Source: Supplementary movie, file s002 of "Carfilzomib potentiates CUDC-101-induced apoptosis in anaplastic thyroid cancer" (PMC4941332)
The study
The authors treat cultured human anaplastic thyroid cancer cell lines with carfilzomib (a proteasome inhibitor), CUDC-101 (an inhibitor of histone deacetylases, EGFR and HER2), or both, and compare the cells with vehicle-treated ones.

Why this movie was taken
It belongs to a time-lapse set of 8505c cells with four conditions: vehicle control, carfilzomib 6 nM, CUDC-101 0.8 μM, and both together. This one is most likely the vehicle control, but the file carries no treatment label, so this is an inference. Single panel, bright-field transmitted light, no fluorescent marker; 40X objective with a 0.5X magnification changer. Cells were plated 24 h before vehicle or drug was added. The paper states one image every 10 min for 48 h, which fits about 289 distinct frames. The printed clock runs only from 00:00:00 to 00:09:36 and does not match that real time. No scale bar is given.

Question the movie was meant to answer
How do the number, shape and survival of 8505c cells behave over 48 h in this condition, as a comparison for the other conditions?

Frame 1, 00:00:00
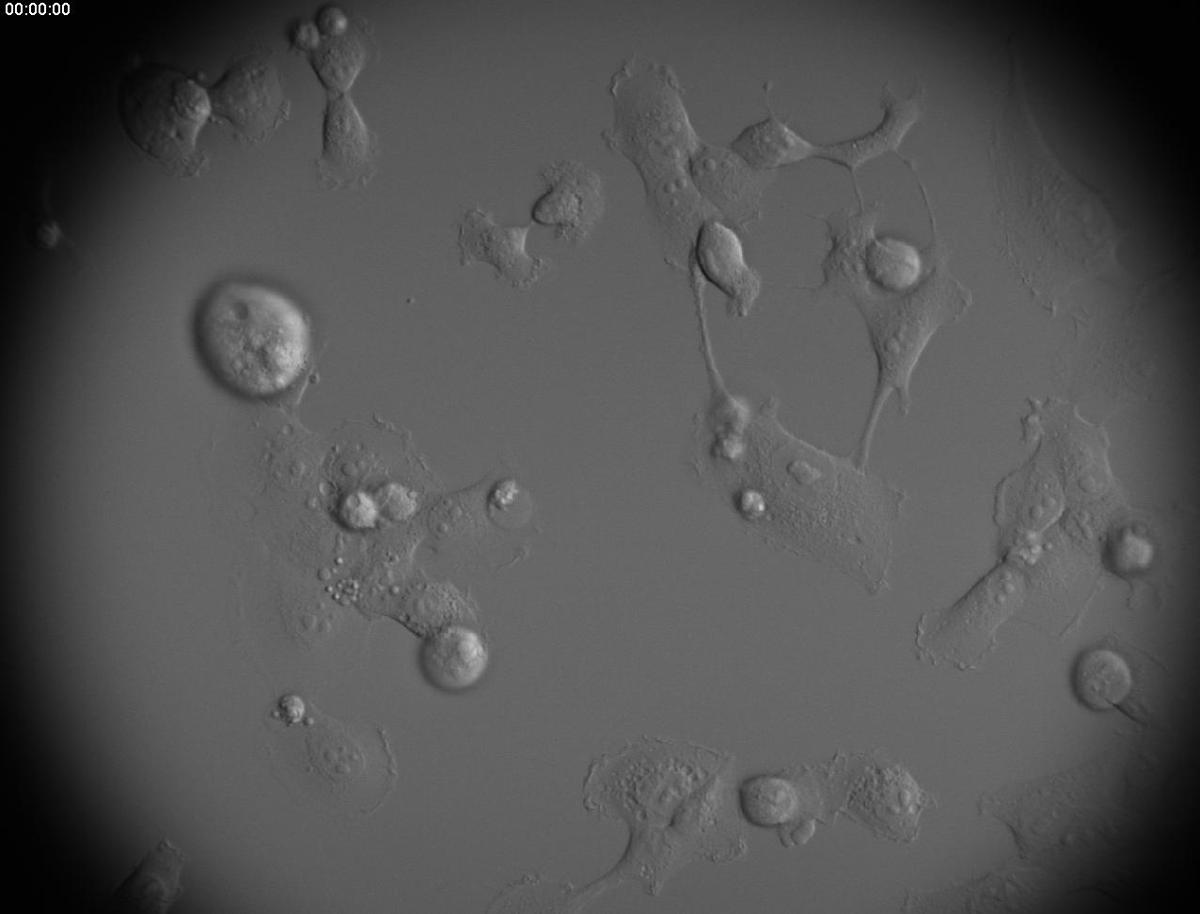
These 8505c cells, from a human anaplastic thyroid carcinoma, have largely lost epithelial organisation: they attach to the dish singly or in loose patches, crawl and divide. Actin polymerisation pushes out their thin leading margins, adhesions to the substrate hold them flat, and myosin contraction pulls the rear forward. To divide, such cells normally loosen their adhesions, round up, split and respread. Proliferation also relies on the proteasome, which clears cyclins and other regulators, and on growth-factor signalling and histone deacetylases; the two drugs target these. The file does not name the treatment, and a companion movie of the set suits the vehicle control better, so these pathways may be partly inhibited here. All 577 images differ: 48 h needs one every 5 min, and the stated 10 min would double every scaled time.

One day after plating, the culture is sparse and well attached, with ample bare substrate for growth. Many cells are spread thin enough to reveal nuclei with nucleoli, and their ruffled edges suggest active protrusion. Long, thin processes link several neighbours, perhaps retraction fibres left as cells moved apart or remnants of division. Other cells are rounded and thick, including a very large one above the left-hand cluster, which may be polyploid. They could be entering mitosis, poorly attached or dying; one frame cannot decide. Small granular bodies on the clusters are probably remains of dead cells, so some death likely preceded filming.

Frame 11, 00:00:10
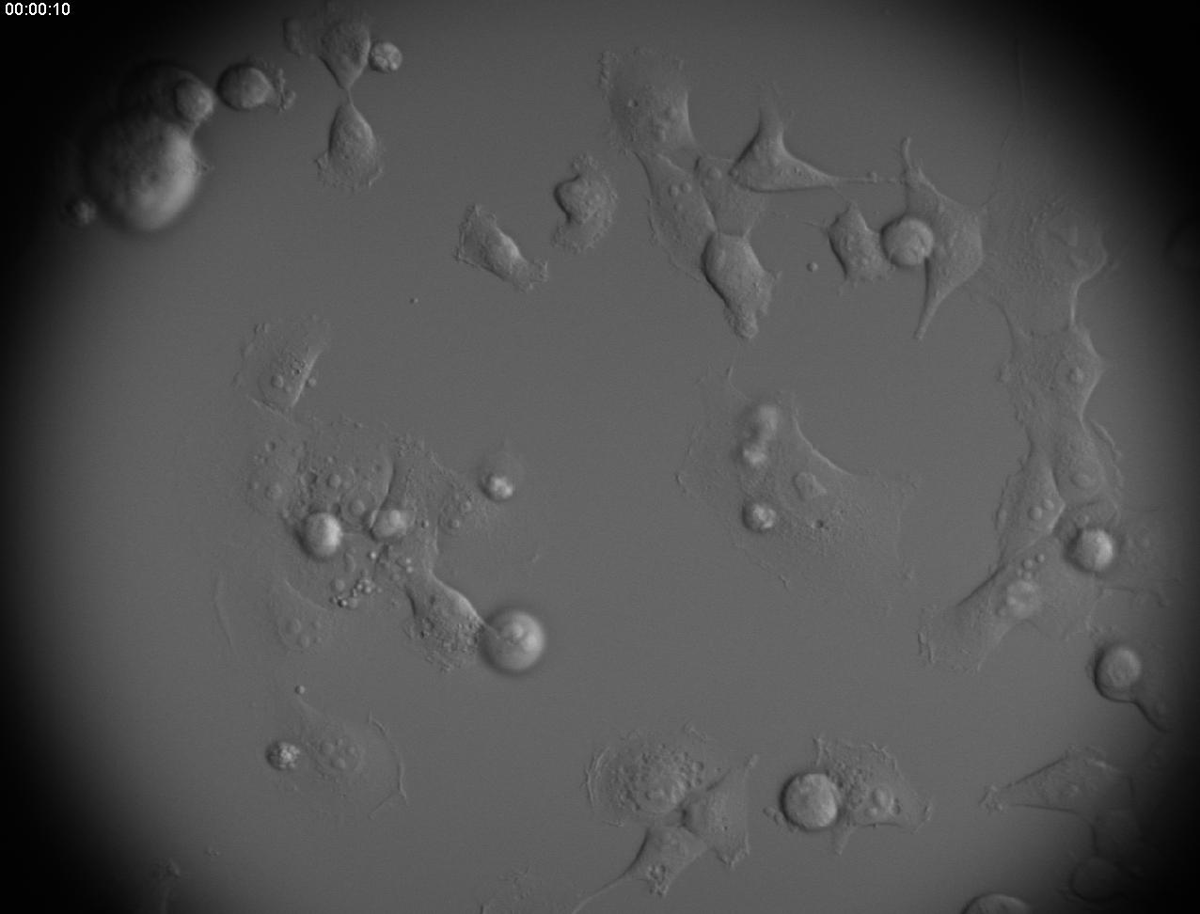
Over roughly 50 minutes (48 h scaled to the clock), the crawling cells keep remodelling their attachments, and one cell divides. The round cell at lower right pinches into two bodies within about 10 minutes. One stays a sphere roughly a quarter narrower than the mother, while the other flattens against it and is hidden by the end, so cleavage fits better than a passing lobe.

The two long processes reaching the large central flat cell prove to be trailing tails. The right-hand one lets go first and its owner shortens into a compact body, then the spindle cell's tail disappears, as expected when myosin pull outlasts rear adhesion. The flat cell then spreads wider and thinner, perhaps because that pull is gone and actin protrusion meets less resistance.

The giant round cell glides away to the upper left without a leading lamella and blurs at the end, uncovering a flat, ruffling cell. That favours weak attachment, with drift or passive rolling; polyploidy remains untested. A cell in the upper left rounds up and another at the bottom becomes rounder, possibly entering mitosis.

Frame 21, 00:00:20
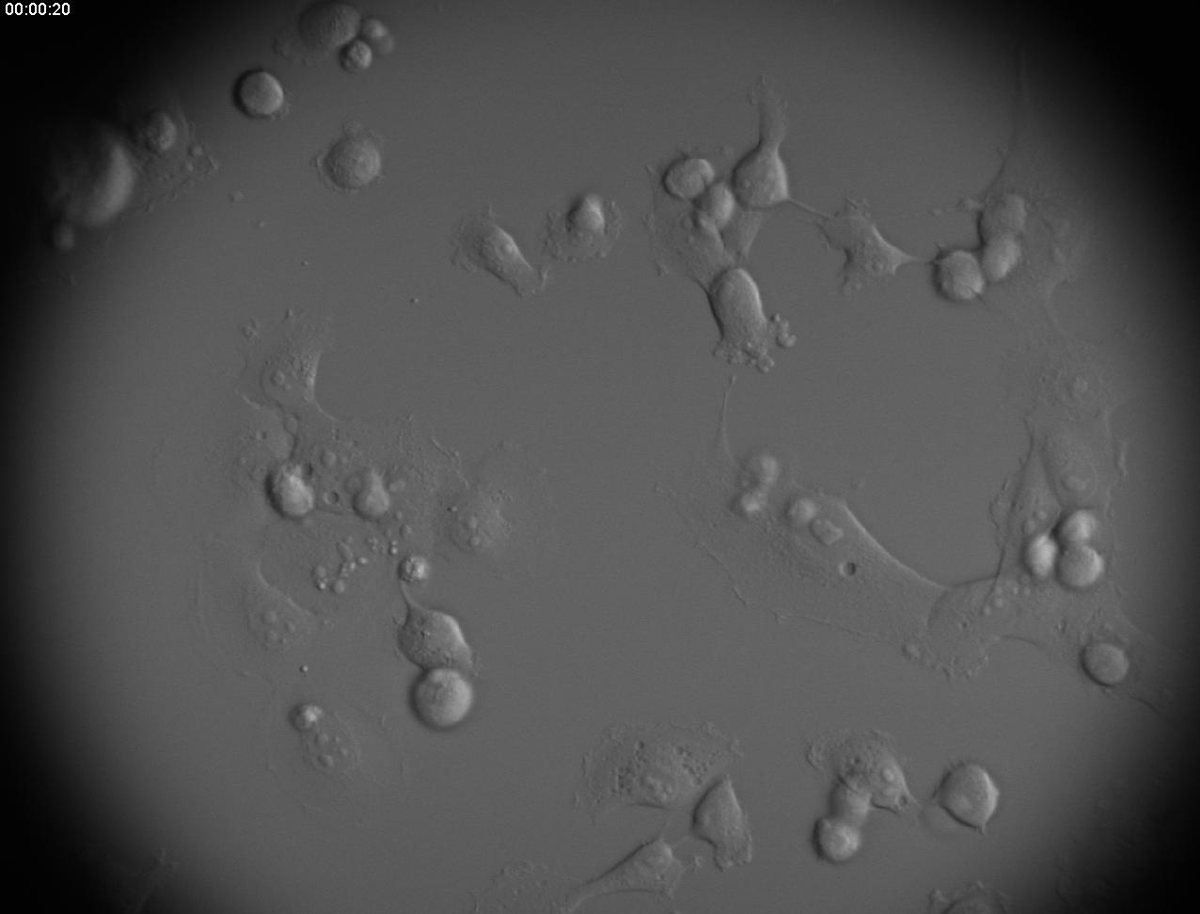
Several cells now complete mitosis, so the machinery for entering and leaving it works here, whatever the treatment. Two spread cells, at the upper centre and upper right, withdraw their margins, become spheres and split into two rounded bodies. A third, on the right beside a small bright round body, does the same and splits earlier. The round cell at the bottom elongates and pinches in two, supporting the earlier guess that it was entering mitosis. Rounding to splitting takes roughly 25 to 40 minutes on the scaled clock, within the usual range for human cells. Probably cortical myosin drives the rounding, anaphase follows cyclin B destruction by the proteasome, and an actomyosin ring cleaves the cell; chromosomes are not resolved.

Two upper-left cells stay round and undivided, one after its thin bridge to a neighbour disappears. The central flat cell reaches the right-hand group, while small blebs on the upper-centre cluster could be stress or contractility.

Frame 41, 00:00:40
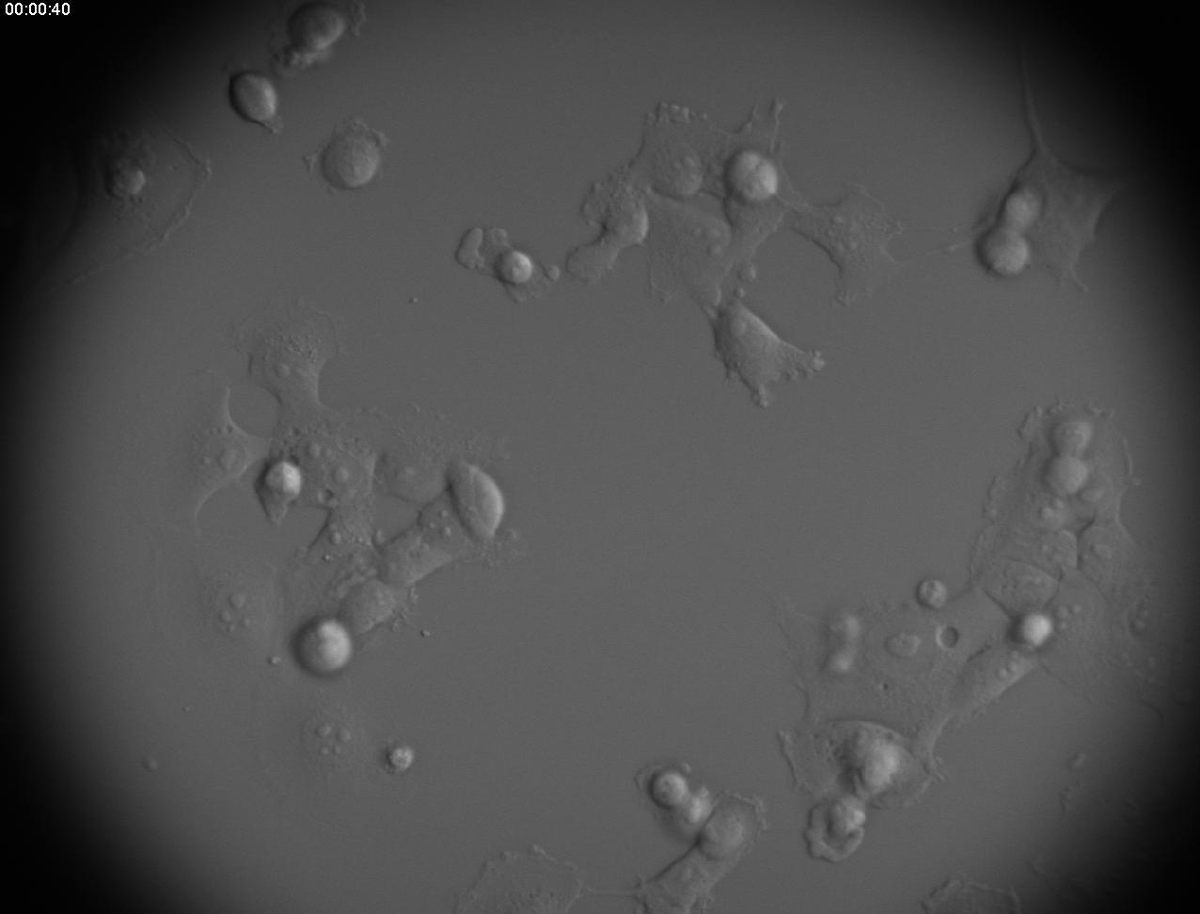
The culture keeps cycling: over about 100 minutes on the scaled clock, new cells round up and divide, while daughters of earlier divisions in the upper-centre group reattach and flatten. In the left-hand cluster, the teardrop cell withdraws its tail, becomes a sphere, swells into an oval and splits. Its daughters flatten within roughly 30 minutes, presumably as integrin adhesions and actin protrusion return. A flat cell at the far right also thickens and cleaves, and a granular cell at the bottom balls up and probably divides.

The left cluster's round neighbour and the two upper-left cells stay undivided, so normal mitosis is less likely for them; weak attachment or mitotic delay remain possible. The giant sphere briefly reappears and leaves, supporting loose floating.

The central flat cell crawls toward the lower right, stretching then retracting a tail, as rear release lags front advance. Left of the upper-centre group, one cell contracts into a small body with lobed margins; blebbing motility or early death could explain it.

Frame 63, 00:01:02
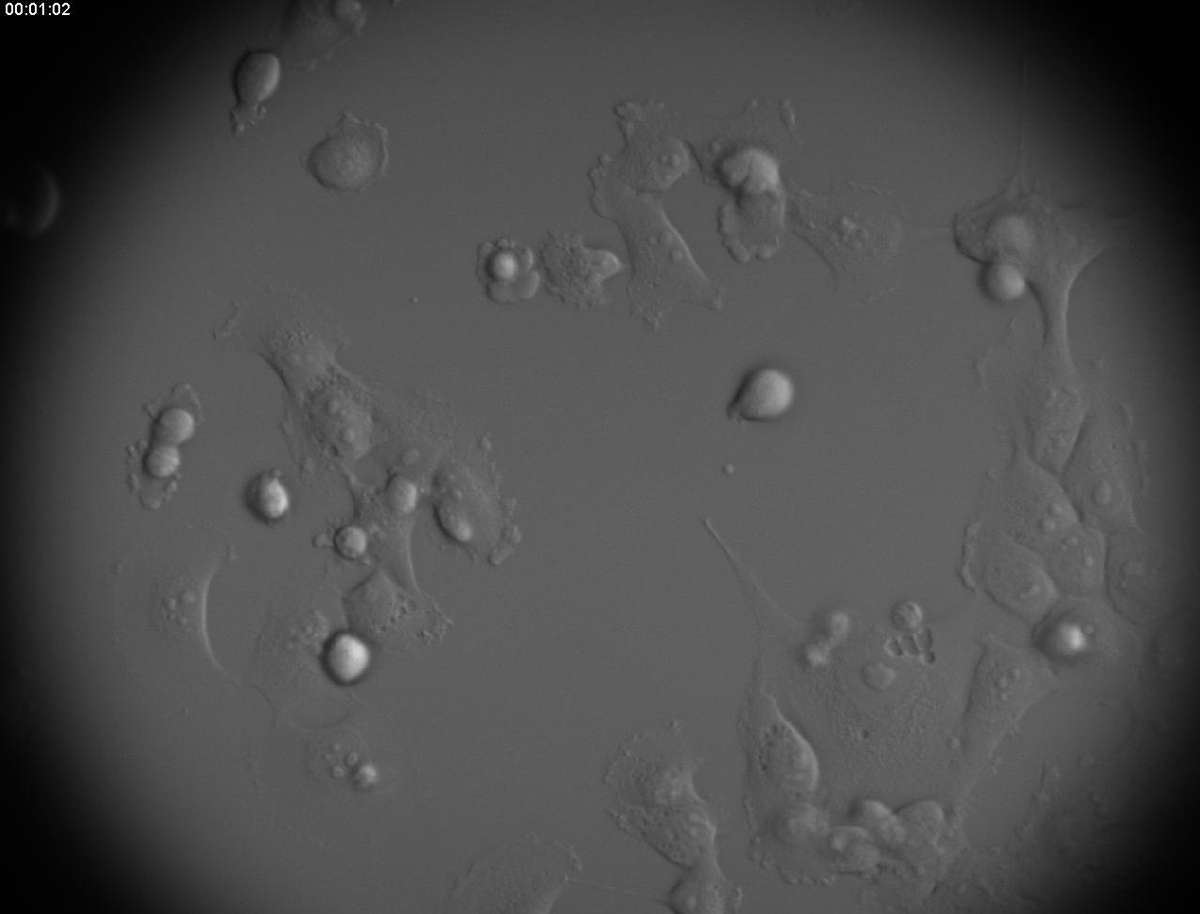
The culture is still proliferating. Over about 110 minutes on the scaled clock, cells complete the loop from detachment to division to respreading. The crescent-shaped cell beside the left cluster breaks its contacts and balls up within about 15 minutes. It then splits, and its daughters push out ruffled margins, a sign that protrusion resumes soon after cleavage. The lens-shaped cell in that cluster also rounds and divides, and earlier daughters on the right settle into a flat, close-packed patch.

Below the upper-centre group, a stretched cell frees itself and rounds up, as does a flat cell at the far left edge; both may be entering mitosis.

Two round cells in the left cluster remain undivided. The upper-left pair change differently, one growing a tail and the other a thin margin, which favours weak attachment over mitotic delay. The small lobed body keeps reshaping, so live blebbing now seems likelier than early death. In the large flat cell, a ring-like structure, probably a vacuole, gives way to several smaller ones, perhaps by fission.

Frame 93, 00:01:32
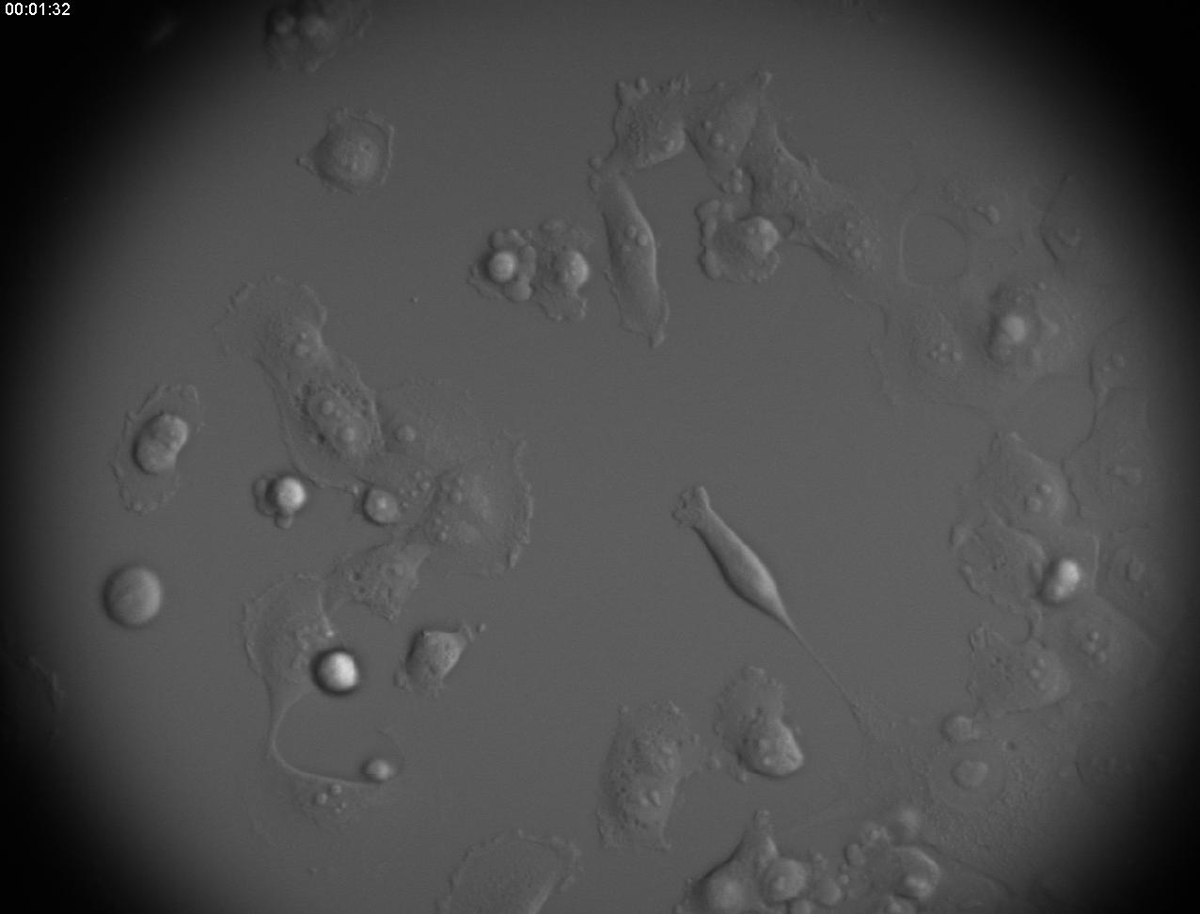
Over about 150 minutes on the scaled clock, these cells mainly exchange attachments, and rounding alone predicts mitosis poorly. The cell freed below the upper-centre group becomes a sphere but does not divide, correcting my earlier suggestion that it was entering mitosis. It moves to the tip of the long, thin process, then pushes out a narrow protrusion and within about 45 minutes becomes a spindle with a ruffled front. Probably new adhesions along the process gave its actin something to push from. By contrast, a sphere in the upper part of the right-hand group, round for about an hour, splits into two smaller bodies. They stay rounded on top of their neighbours, so this is probably a division with slow respreading, although fragmentation is possible.

The second crescent-shaped cell, at the far left, contracts to a lens and then a sphere; only cleavage would show mitosis. The ruffled daughter pair nearby now shares one outline around a two-lobed body, so overlap or failed abscission is possible.

A left-cluster cell stretches its link, breaks free and moves away, while its neighbours spread into a broad lamella. The large cell's small vacuoles merge within about 10 minutes into one ring, which then shrinks. The cluster's two round cells remain undivided, too long for normal mitosis.

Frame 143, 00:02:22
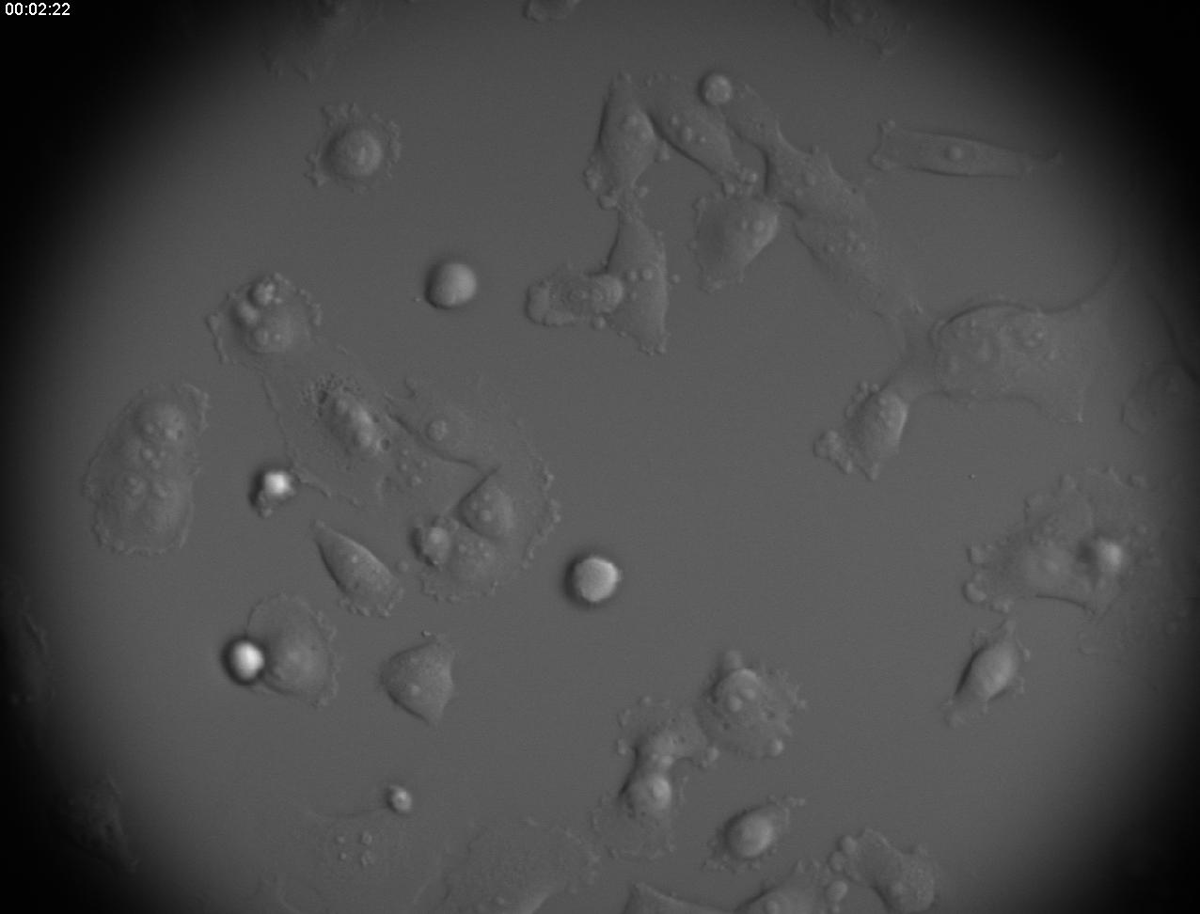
The culture loosens, yet cell number still rises: over about 250 minutes on the scaled clock, adhesions turn over and at least two cells divide. The far-left sphere, round for about an hour, shows a band across its middle that fits a metaphase plate, then pinches into two bodies joined by a neck. Both crowd against the adjacent pair and spread, and the shared outline now holds four nucleolus-bearing regions, so daughters of two divisions probably lie together. At the right edge a cell balls up, splits and flattens within about 100 minutes.

The central spindle drops its tail and balls up within about 40 minutes, makes protrusions at both ends, then rounds again, a cycle of detachment without mitosis. A left-cluster cell breaks away as a spindle, and the flat cell below loses its long curved tail and becomes compact.

The right-hand patch loses its close packing. The large vacuolated cell at the lower right shrinks its margins and is replaced by a heavily blebbing body that leaves view, so detachment or early death is likely.

The small lobed body left of the upper-centre group throws out large blebs, then becomes a smooth sphere; failed spreading, mitotic entry or injury could explain this. Its blebbing partner flattens against a neighbour.

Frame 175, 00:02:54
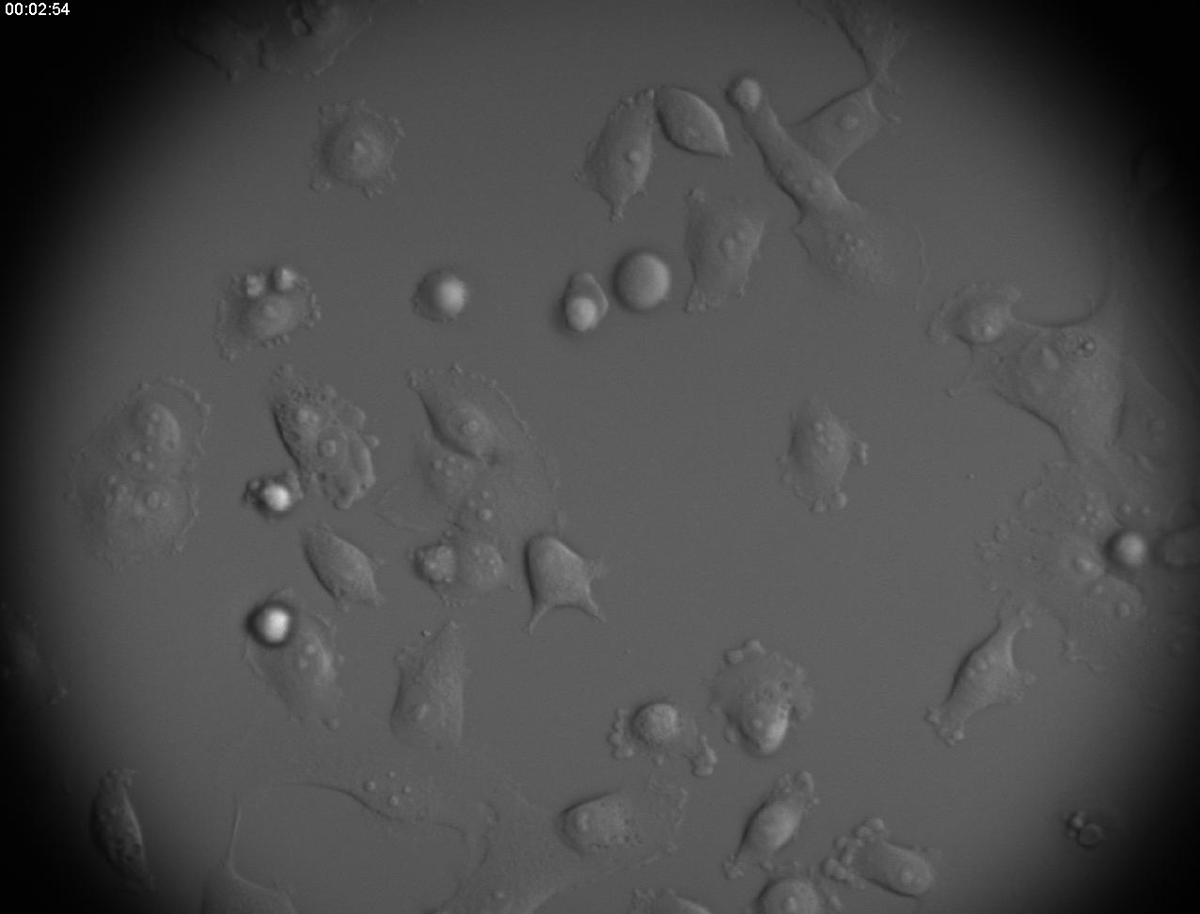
The culture keeps exchanging attachments over about 160 minutes on the scaled clock, with no clear division. The central sphere, probably the cell that earlier balled up as a spindle, touches the left cluster's edge and becomes a flatter, pronged cell within about an hour. It respreads undivided, so its rounding was reversible detachment. The sphere above it blebs repeatedly without cleaving, too long for ordinary mitosis; failed spreading or injury now fits better.

The vacuolated left-cluster cell withdraws its broad lamella into a compact, lobed body, probably as cortical tension overtakes adhesion. Its neighbours stay flat, arguing against a culture-wide collapse.

Within the last 25 minutes or so, the upper-centre pair resolves into a large smooth sphere and a small teardrop body. The sphere may be entering mitosis, but only cleavage would show it. Nearby cells separate, and the right-hand cell drops its link to the large flat cell and crawls off. The far-left outline still contains four nucleolus-bearing regions without clear borders, so several overlapping cells, the daughters of two divisions, fit better than one binucleate cell.

